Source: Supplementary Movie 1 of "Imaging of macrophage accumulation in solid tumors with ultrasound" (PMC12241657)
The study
The authors develop a way to label macrophages with lipid-shelled, gas-filled microbubbles (an ultrasound contrast agent), so that the cells can be followed by ultrasound. Cultured macrophages are incubated with microbubbles; because the bubbles float, the dish is turned upside down to bring them into contact with the attached cells.

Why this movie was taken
It is part of the basic description of the labelling step, filming a live cell in the presence of microbubbles. The cell is from the mouse macrophage line RAW264.7 and expresses mCherry (magenta). Microbubbles carry no stated fluorescent marker; in the paper's related microscopy images they are the black dots. Single-panel time-lapse confocal microscopy; the grey background is probably transmitted light (not stated). The printed clock runs from 00:00 to 11:23, most likely min:s (units not printed). Scale bar 10 µm. No drug treatment is stated.

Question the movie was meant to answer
How do the macrophage and the microbubbles around it behave over time, and does their relationship change?

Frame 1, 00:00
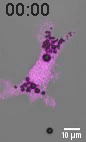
This RAW264.7 macrophage is already heavily loaded with microbubbles, so the movie opens after capture has begun. Macrophages normally take up particles of this size by phagocytosis: surface receptors bind the particle, actin pushes membrane around it, and the sealed phagosome is carried inward and matures. A gas core in a thin lipid shell is an unusual cargo, because it is buoyant, compressible and able to shrink as gas dissolves. The experiment asks whether the cell keeps, moves, engulfs or loses these bubbles.

The cell is spread and elongated, with broad, thin lamella-like extensions at both ends and mCherry brightest in the thick central body, which probably holds the nucleus. Dozens of bubbles, from under 1 to about 5 µm across, are gathered in two groups on either side of that body, and a few tiny ones line a narrow protrusion. This sorting suggests the cell has either transported them or has little room for them over its thick centre. mCherry signal overlaps many bubbles, which fits engulfment, but a single view cannot separate bubbles inside from bubbles held against the surface. One bubble of about 4 µm lies free, well beyond the cell's edge, and offers a useful comparison for bubble behaviour without a cell.

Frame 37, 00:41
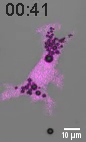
The macrophage is actively remodelling its edge, and the bubbles move with it. Within 41 s (taking the clock as min:s), the far lamella spreads sideways into a T shape, a new thin sheet grows from the flank of the body, and the stubby lower protrusion lengthens by roughly 5 µm as it narrows. Such speed fits actin-driven protrusion, with myosin contraction probably reshaping the cell behind it.

Small bubbles in the upper group spread into a column reaching into the lamella, while the tiny ones strung along the narrow protrusion gather into a clump near its end. In the lower group, neighbouring bubbles shift by different amounts. The free bubble barely moves, so drift alone cannot explain this: the cell's bubbles are mechanically coupled to its cytoplasm or surface. Motor transport, cytoplasmic flow or surface dragging could each do this, so the movement does not prove engulfment. The larger bubbles keep their size, with no obvious gas loss, and both groups persist.

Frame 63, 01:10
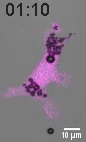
The macrophage is now pulling in some extensions while pushing out others, and its bubbles are divided accordingly. The T-shaped lamella loses its side arm, leaving a compact, mCherry-bright knob at the tip, where the membrane has probably folded or thickened. The leading few bubbles of the column cluster inside this knob, while those behind stay with the main group, so a gap opens between them. The bubbles are therefore not one rigid raft; each seems to follow its local patch of cell.

At the other end, the outermost small bubble moves about 5 µm inward as its lamella narrows, while larger neighbours shift only 1–2 µm, so the lower group tightens. Dynein transport, rearward actin flow or simple retraction could each do this. Meanwhile, the flank sheet extends by roughly 4 µm and the lower protrusion broadens, still without large bubbles, consistent with thin, actin-rich sheets that exclude bulky cargo. The free bubble stays put, and the large bubbles show no clear shrinkage.

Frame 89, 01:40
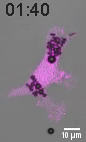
The macrophage draws its cargo back toward the body while its edges keep exploring. At the far tip, the mCherry-bright knob opens into a broad, thin sheet whose edge retreats about 2–3 µm. The leading bubbles travel inward about 4 µm from roughly 01:15, nearly rejoining the main group, so their earlier separation was temporary. They outpace the edge, leaving a bubble-free margin, so edge retraction alone is not enough. Their steady 0.15–0.2 µm/s is several times faster than the 0.03–0.04 µm/s reported for phagosomes in J774 macrophages, a speed comparable to rearward actin flow, and approaches the slow end of dynein's test-tube range (PMC5719076). Ordinary rearward flow alone therefore fits poorly; a motor pull or contraction of the thin sheet probably helps, though neither is shown.

The opposite lamella tapers and shortens by about 3 µm, and most of the lower group shifts 1–2 µm toward the body. The lower protrusion instead fans out beyond a faint neck, and the flank sheet develops bright patches, probably ruffles. The narrow protrusion keeps its tiny bubbles near the end, now separated from the main group. The free bubble stays put, and no large bubble is lost.

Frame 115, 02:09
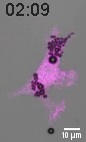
The macrophage now concentrates its outgrowth in the flank sheet while its other extensions thin or fold. The sheet advances about 2–3 µm and fills with mCherry, so cytoplasm is probably following the thin edge. Its bright patches merge and move back toward the body around 01:58, then fade into it, supporting ruffles that fold up and sweep rearward with actin flow. The lower protrusion narrows from a fan to a bright ridge on a dimmer neck, probably membrane folding or thickening as the sheet loses spread area. Its faint tip lies near the free bubble, but no contact is visible.

The lower bubbles pack closer to the body: outer small ones move inward about 3 µm, the larger ones 1–2 µm, as their lamella thins. In the upper group, small bubbles line up into the narrow protrusion while its end bubbles draw slightly inward, closing the gap by about 02:05. That separation was therefore temporary, and traffic there may run both ways. No large bubble is lost or visibly shrinks.

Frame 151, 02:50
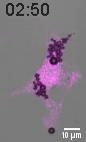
The macrophage has reached the free bubble, the first apparent new contact in this movie. The lower protrusion's mCherry-bright ridge stays strong until about 02:25, then fades and is largely dispersed by about 02:43, as the tip advances roughly 3 µm and fans out. The folded membrane and cytoplasm have probably spread into the new sheet. By 02:50 the sheet meets the bubble, whose rim now overlaps faint mCherry. The bubble shifts less than 0.6 µm, so the cell came to it. Whether receptors hold it, or membrane is starting to wrap it, is not yet clear.

Elsewhere, the far lamella retracts about 3 µm. The lamella opposite holds its reach, but its mCherry dims by about a quarter as it thins, so the cell is not simply pulling in everywhere to feed the new sheet. The smaller upper bubbles crowd inward, some moving about 3 µm to sit beside the largest one, which shifts under 1 µm, while a bubble-free pocket of cytoplasm opens among them. The flank sheet advances about 2 µm, its mCherry now concentrated near the front over a thinner middle, probably a new ruffle. Captured bubbles remain in place, with no obvious shrinkage.

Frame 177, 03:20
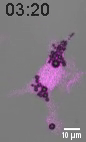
The macrophage has now captured the bubble it reached, and is drawing it inward. The pull begins as the sheet meets the bubble at about 02:50: it moves about 2 µm toward the body in the first 16 s (roughly 0.13 µm/s), then only 0.6 µm more by 03:20. The captured bubbles shift 1–2 µm the opposite way, so field drift cannot explain it. Meanwhile the sheet spreads around and past it, leaving faint mCherry about 3 µm beyond. Advancing membrane with inward-moving cargo fits a bubble gripped by receptors and coupled to rearward actin flow. The first tug is faster than actin flow and phagosomes usually move in cultured macrophages (about 0.03–0.04 µm/s; PMC5719076), so active contraction probably adds to it. Overlap from one viewpoint still cannot show a sealed phagosome. The bubble keeps its size.

Toward the body, the protrusion narrows to a faint neck. The far lamella keeps retracting and the upper group packs into a narrower column, closing its bubble-free pocket by about 03:06, yet the gap to the tiny end bubbles reopens. The flank ruffle lengthens into an arc as its sheet widens, and the opposite lamella regains about 1–2 µm of faint reach.

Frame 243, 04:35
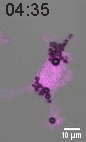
The macrophage clasps its newly captured bubble on every side, the clearest sign of engulfment so far. mCherry brightens first on the bubble's far side at about 03:40, then all round it, and from about 03:45 to 04:10 it forms an unbroken ring around a dark centre, about four times brighter than the protrusion's neck. While the ring lasts, the inward pull drops from about 0.07 to 0.025 µm/s, then recovers. A phagocytic cup, thick with cytoplasm and probably actin, would look like this, and its start about a minute after contact fits cups in other macrophages, which complete in 2–3 min (PMC7948798). By 04:24 the signal lies mostly on one side, and one view cannot show the cup sealing above and below. Overall the bubble travels nearly 4 µm toward the body (about 0.05 µm/s), and its gap to the lower group shrinks from about 17 to 12 µm.

The flank ruffle sweeps back from about 03:34. Its sheet fills with mCherry and retracts by about 7 µm, merging into the body by 04:35, so membrane and cytoplasm are probably being reclaimed. Meanwhile the opposite lamella extends at least 5 µm, mainly between 03:50 and 04:10, with no bubbles entering it. A bubble-free patch of mCherry settles at the edge of view on that side, probably the margin of a neighbouring cell.

The upper bubbles spread from a column into a broader group, and small ones again bridge toward the narrow protrusion's tip. A side cluster separates by 03:45 where a small new sheet later grows. The large bubbles neither visibly shrink nor leave.

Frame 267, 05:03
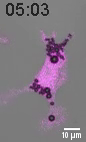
The macrophage re-spreads the sheet around its captured bubble while still drawing that bubble in. The mCherry left on one side of the bubble disperses after about 04:40 into a wide, faint fan. A ruffle would fade like this, but so would a finished cup: in other macrophages, sealed phagosomes lose their actin (PMC4634337). The dispersal therefore neither proves nor rules out closure. The bubble still travels about 1.5 µm inward at roughly 0.05 µm/s, so inward transport does not require the protrusion to shorten.

In the same protrusion, a smaller bubble of about 2.4 µm breaks away from the lower group and moves about 2 µm outward, mostly after 04:35. Opposite movements within one extension argue against a single uniform flow: the two bubbles may differ in depth, attachment or motor pull. Size may matter too, since in J774 macrophages 3 µm phagosomes move persistently inward, whereas 1 µm ones often reverse and 2 µm ones often pause (PMC5719076).

Meanwhile, the flank and small side sheets retract 3–4 µm, narrowing the body, and the side cluster rejoins the upper group. Two thin spikes grow from the upper end, and leading bubbles advance up to 3 µm toward one of them. Contraction may be squeezing cytoplasm that way. No large bubble is lost.

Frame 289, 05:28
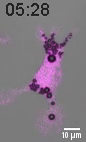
The macrophage keeps contracting its body while sending bubbles out into its upper spikes. The flank edge retreats about another 3 µm, and the largest bubble and most of the upper group shift steadily about 1.5 µm away from it, as cargo coupled to a reshaping cell would. The end bubbles of the narrow protrusion hardly move, and the chain behind them thins into separate bubbles. The tip is probably held by adhesion while its base is pulled away.

Small bubbles advance about 3 µm into each of the other two spikes. Pressure-driven cytoplasmic flow from the contracting body fits, but motor transport or surface movement could do the same. A side cluster becomes more separate, and part of the lower group packs into its own compact cluster.

The newly captured bubble moves inward only about 0.7 µm (roughly 0.03 µm/s), so its transport is slowing. Its sheet meanwhile spreads outward about 3 µm on one side and retracts on the other, so the bubble is not simply following the edge. No large bubble is lost or shrinks.

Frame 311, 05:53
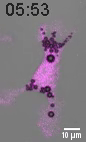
The macrophage brings bubbles together in its lower protrusion while spreading others into its remaining extensions. The newly captured bubble moves about 1.7 µm inward, mostly as a burst near 0.1 µm/s between 05:37 and 05:46, so its earlier slowing was only a lull. The smaller bubble moves about 1 µm outward, mainly after 05:41, cutting their separation from about 8 to 5.5 µm. Local contraction between them could draw both together, though separate attachments or motors also fit. Their sheet narrows into a tongue with mCherry gathered toward its tip, so the bubble still moves against the direction of outgrowth.

At the upper end, a bubble advances nearly 4 µm along one spike, fast until 05:41 and then slower, while a faint sheet spreads between the spikes. The side cluster rejoins the upper group, leaving a tiny bubble behind. The flank retracts about 2 µm more, and small lower bubbles shift toward the opposite lamella, loosening their cluster. That fits cytoplasm displaced by contraction, but does not prove it. The large bubbles remain, without clear shrinkage.

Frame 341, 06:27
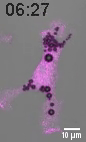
The macrophage retrieves bubbles from one upper spike while advancing others through its neighbour. The retreating spike's tip becomes mCherry-bright and swells, then collapses into the bubble group; its leading bubble moves inward about 5 µm, mostly after 06:09 at roughly 0.2 µm/s, so its earlier advance is reversed. Only a few micrometres away, a small cluster moves outward about 2–3 µm and leaves the main group, as the sheet around it gains mCherry. Body-wide pressure alone cannot explain these opposite movements; local retraction and protrusion, or separate motor pulls, probably add to it.

The newly captured bubble travels inward another 1.3 µm (about 0.04 µm/s). The smaller bubble no longer moves outward but drifts slightly inward, weakening the idea that local contraction draws them together. From 06:16, a bright transverse ridge forms at that protrusion's tip, and the opposite lamella's end also brightens, both probably ruffles. The nearby small lower bubbles shift about 1.5 µm toward that lamella. The large bubbles remain, without clear shrinkage.

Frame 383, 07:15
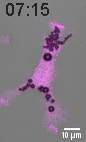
The macrophage now draws its upper bubbles into one column and hauls in both bubbles of its lower protrusion together. The small cluster that had left the upper group moves about 2 µm back between 06:36 and 06:43, while other bubbles advance to meet it. Once joined, they extend outward again as the group narrows. mCherry gathers into a bright crest at that tip by 06:59, probably a ruffle or folded sheet. Bubbles also fill the narrow protrusion into a nearly continuous chain, but its tip holds still, so cargo is entering without outgrowth.

The newly captured bubble and its smaller neighbour each travel about 2 µm inward (roughly 0.04 µm/s), keeping the same spacing. This suggests a shared pull and further weakens the idea that they are being drawn together. Meanwhile that protrusion's ridge curls and narrows as a faint sheet spreads from its side. Small bubbles move nearly 3 µm into the opposite lamella's base, stopping by about 06:59, although its end ridge draws inward. Again cargo and edge move independently. No large bubble is lost or visibly shrinks.

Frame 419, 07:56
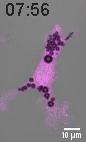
The macrophage pulls its upper cargo toward the body while its lower protrusion redirects its spreading. The upper tip narrows and retracts about 2 µm, its bright crest fading. Leading bubbles draw back nearly 3 µm and the largest about 1.3 µm, packing the group into a shorter cluster. The narrow protrusion's end bubbles instead stay or shift slightly outward, so their chain breaks by about 07:42. The tip is probably still anchored while contraction or rearward flow pulls its base.

The newly captured bubble moves inward about 3 µm (roughly 0.08 µm/s), faster than before. Its smaller neighbour barely moves until the two appear to touch, around 07:35–07:42, then edges inward too. This weakens the earlier shared-pull reading: separate attachments or motors, followed by pushing, fit better. Meanwhile, that protrusion's end ridge fades and its side sheet raises a bright arc, which breaks up by 07:56, probably a short-lived ruffle. No large bubble is lost or visibly shrinks.

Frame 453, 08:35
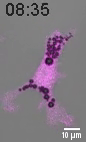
The macrophage shortens its upper end around the packed bubbles and starts new outgrowth from the narrow protrusion. The upper tip retracts about 4 µm and its leading bubbles about 2.5 µm. The largest bubble moves inward about 1.3 µm, while small ones behind it travel 2–3 µm to crowd against it, perhaps because larger cargo meets more resistance in the thick cytoplasm. Other bubbles shift sideways, nearly closing the gap to the narrow protrusion from about 08:28. Faint mCherry spreads roughly 2 µm beyond its end bubbles, which splay apart, so this tip is no longer only an anchored remnant.

The newly captured bubble edges inward until about 08:02, then slips back nearly 1 µm, its neighbour drifting outward about 0.5 µm with it. The inward pull has therefore lost its hold for now, perhaps because the pull weakens or the re-spreading sheet draws both outward. Meanwhile, their sheet's two lobes merge into one fan, and mCherry gathers at its far corner. The opposite lamella curls and draws in several micrometres, yet its outermost bubble stays put, again showing edge and cargo moving independently. A small spike appears on the flank by 08:35. No large bubble is lost or visibly shrinks.

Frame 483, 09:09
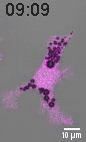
The macrophage is dragging its upper end toward its body while starting a new sheet on the flank. The upper margin retracts about 3–4 µm and the largest bubble moves inward about 2 µm, faster after 08:46. Small bubbles stay packed behind it, but those near the margin spread apart. The cargo therefore does not move as one rigid plug. Myosin contraction with rearward flow is probable.

The narrow protrusion becomes a thin thread. Its faint new sheet largely withdraws, and its end bubble moves out about 1.5 µm by 08:46, then slips partly back, so that outgrowth was brief. Meanwhile the flank spike widens and extends about 4–5 µm, mainly after 08:53, still without bubbles.

The bubbles beside the opposite lamella shift about 1 µm toward the body, while nearby lower bubbles move nearly 1 µm toward the newly captured one, which remains stalled. Its sheet narrows, and a bright ridge forms and then fades, probably another ruffle. No large bubble is lost or visibly shrinks.

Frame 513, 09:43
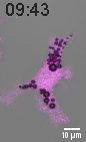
The macrophage is hauling its largest bubble deeper into the body while cargo in its other extensions turns outward. The largest bubble moves inward about 2.5 µm (roughly 0.07 µm/s), but the upper margin and leading bubbles follow by only about 1 µm, so the packed group stretches and gaps open. One small bubble travels about 4 µm and slips alongside the largest, supporting independent movement through deformable cytoplasm. Both drift slightly toward the flank, where the sheet fills with mCherry from about 09:32 but gains little reach, probably as cytoplasm enters it.

In the lower protrusion, two large bubbles move outward steadily by about 1.5 µm and the newly captured one by nearly 1 µm, so its stall has become a slight reversal. Its smaller neighbour hardly moves, while the tip ridge disperses and retracts about 2 µm; outward cargo is therefore not pulled by an advancing tip. The opposite lamella uncurls and its bubbles straighten into a chain, the outermost moving out about 1.4 µm; here cargo follows the edge. Local deformation or cytoplasmic flow could explain this. No large bubble is lost or visibly shrinks.

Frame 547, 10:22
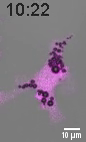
The macrophage folds its flank sheet back while its largest bubbles converge on the body. The largest bubble moves about 2 µm inward and flankward. Its small companion travels nearly 4 µm (about 0.09 µm/s) into the base of that sheet, even as the sheet's main lobe retracts 2–3 µm and only faint mCherry remains beyond. Cargo and edge thus meet from opposite directions, perhaps because the larger bubble displaces its neighbour, though separate motor pulls also fit. The upper margin and leading bubbles draw in about 3.5 µm, while the narrow protrusion's end bubble stays put, probably at an adhesion.

The newly captured bubble resumes its inward course after about 09:50, covering 2 µm as its sheet's tip narrows and retracts; its outward turn was brief. The other lower bubbles shift sideways up to 2 µm toward a patch where mCherry brightens, probably a ruffle or local bulge. The opposite lamella thins as its bright end reaches the edge of view, but its bubble chain hardly moves, so last interval's coupling was temporary. No large bubble is lost or visibly shrinks.

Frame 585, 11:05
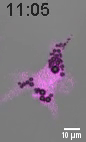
The macrophage has now brought its newly captured bubble into the resident lower group, about eight minutes after reaching it. The bubble moves nearly 3 µm inward and sideways (roughly 0.07 µm/s). It closes most of the remaining gap by 10:38, then travels with the cluster, which itself shifts about 1.5–2.3 µm. Its protrusion narrows and its tip retracts about 2 µm, so contraction probably contributes. Pooling with older cargo suits engulfed bubbles gathering near the body, but surface-held bubbles could be swept there too.

The largest bubble stalls, while its small companion still moves about 2.4 µm past it along the flank. That weakens the idea that the larger bubble displaces it and favours a separate pull or local flow. Bubbles refill the narrow protrusion from about 10:38 as its tip stays put.

The flank's bright lobe collapses, then a faint sheet with a curved rim spreads there after 10:52, and mCherry brightens beside the thinning opposite lamella: outgrowth has been redirected again. No large bubble is lost or visibly shrinks.

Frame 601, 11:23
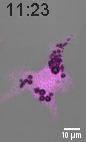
The macrophage ends the movie holding its pooled cargo almost still while its thin sheets keep remodelling. The newly captured bubble and its large neighbours move less than 0.5 µm, so they have stayed in place through these last 18 s. The largest bubble creeps about 0.5 µm inward, and its companion about 1 µm toward the flank sheet, whose curved rim disperses into a faint fan.

Beside the opposite lamella, mCherry spreads smoothly over a broader area as the lamella thins. Most bubbles there shift 1.5–2 µm toward this new sheet, while the outer lower one barely moves, so the chain pivots. Local cytoplasmic flow or a pull on individual bubbles could explain this.

Over about 11 min, the cell reaches, captures and pools one free bubble, and visibly loses no large one. Retention is therefore firm while positions stay dynamic. Engulfment is likely, but depth imaging or a membrane marker would be needed to separate internal from surface-held bubbles.

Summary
This macrophage explores with thin, changing sheets, takes hold of a bubble it meets and carries it toward its body. At 00:00 it already holds dozens of microbubbles in two groups flanking the mCherry-bright body. One bubble of about 4 µm lies free and barely moves. The lower protrusion lengthens, folds, re-spreads and reaches this bubble by 02:50, when inward pulling starts at once (about 0.13 µm/s). From about 03:45 to 04:10 mCherry rings the bubble completely and its inward movement slows. It then resumes its path, travelling about 20 µm inward in all, averaging 0.04 µm/s. It slips outward by 1–2 µm between about 08:00 and 09:45, and joins the lower group by 11:05.

Meanwhile the flank sheet forms and collapses repeatedly. The upper end branches into bubble-carrying spikes by 05:53 and shortens after 07:15, and the largest bubble is drawn toward the body, faster after 08:35. Bubbles often move differently from their neighbours or from the nearest cell edge. Rearward actin flow, myosin contraction, microtubule motors and cytoplasmic flow probably contribute, but none was measured. No large bubble is visibly lost or shrinks.

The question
The movie answers partly. The relationship does change: the macrophage goes to a stationary free bubble (00:00 to 02:50), couples to it, encloses it with cytoplasm in the plane of view (03:45 to 04:10), retrieves it (05:53, 08:35), then pools it with older cargo (11:05, 11:23). Bubbles captured before the movie stay with the cell but are repeatedly rearranged, so retention is firm over 11 minutes while position is not. The authors' legend describes engulfment followed by stable retention. The brief ring of mCherry, as a phagocytic cup would make, and the long inward journey make that likely. Still, one view cannot show the cup sealing above and below, so internal and surface-held bubbles are not fully separated. The speed does not settle it either: 3 µm phagosomes in J774 macrophages move at the same 0.04 µm/s, which is also comparable to rearward actin flow (PMC5719076). This is one cell, and most of its loading happened before filming.

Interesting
First, the captured bubble moves inward while its sheet spreads outward (02:50 to 03:20, and again 04:45 to 05:53). The cell may separate protrusion from cargo transport, using rearward actin flow or dynein. The opposing movement is clear; the mechanism is uncertain. Imaging actin and microtubules, with blebbistatin, a dynein inhibitor or nocodazole, would test it.

Second, the groups stay around the thick centre, and the smallest bubbles occupy the thinnest extensions (00:00, 05:53, 11:23). The nucleus and limited space may sort cargo by size. Transport could add to this: in J774 macrophages large phagosomes move persistently inward, mainly by dynein, while small ones go both ways and depend more on actin (PMC5719076). I am fairly sure of the pattern, less of the cause. A nuclear dye, depth imaging and size-matched beads would help.

Third, large bubbles keep their size throughout, including after capture (about 5.4 and 4 µm, unchanged within roughly 0.3 µm). The shell may resist early phagosomal attack, or the bubbles may still be outside. Lack of visible shrinkage is fairly certain at this resolution. Hours-long imaging with labelled shells, a pH sensor and an outside-only dye or quencher would distinguish these.

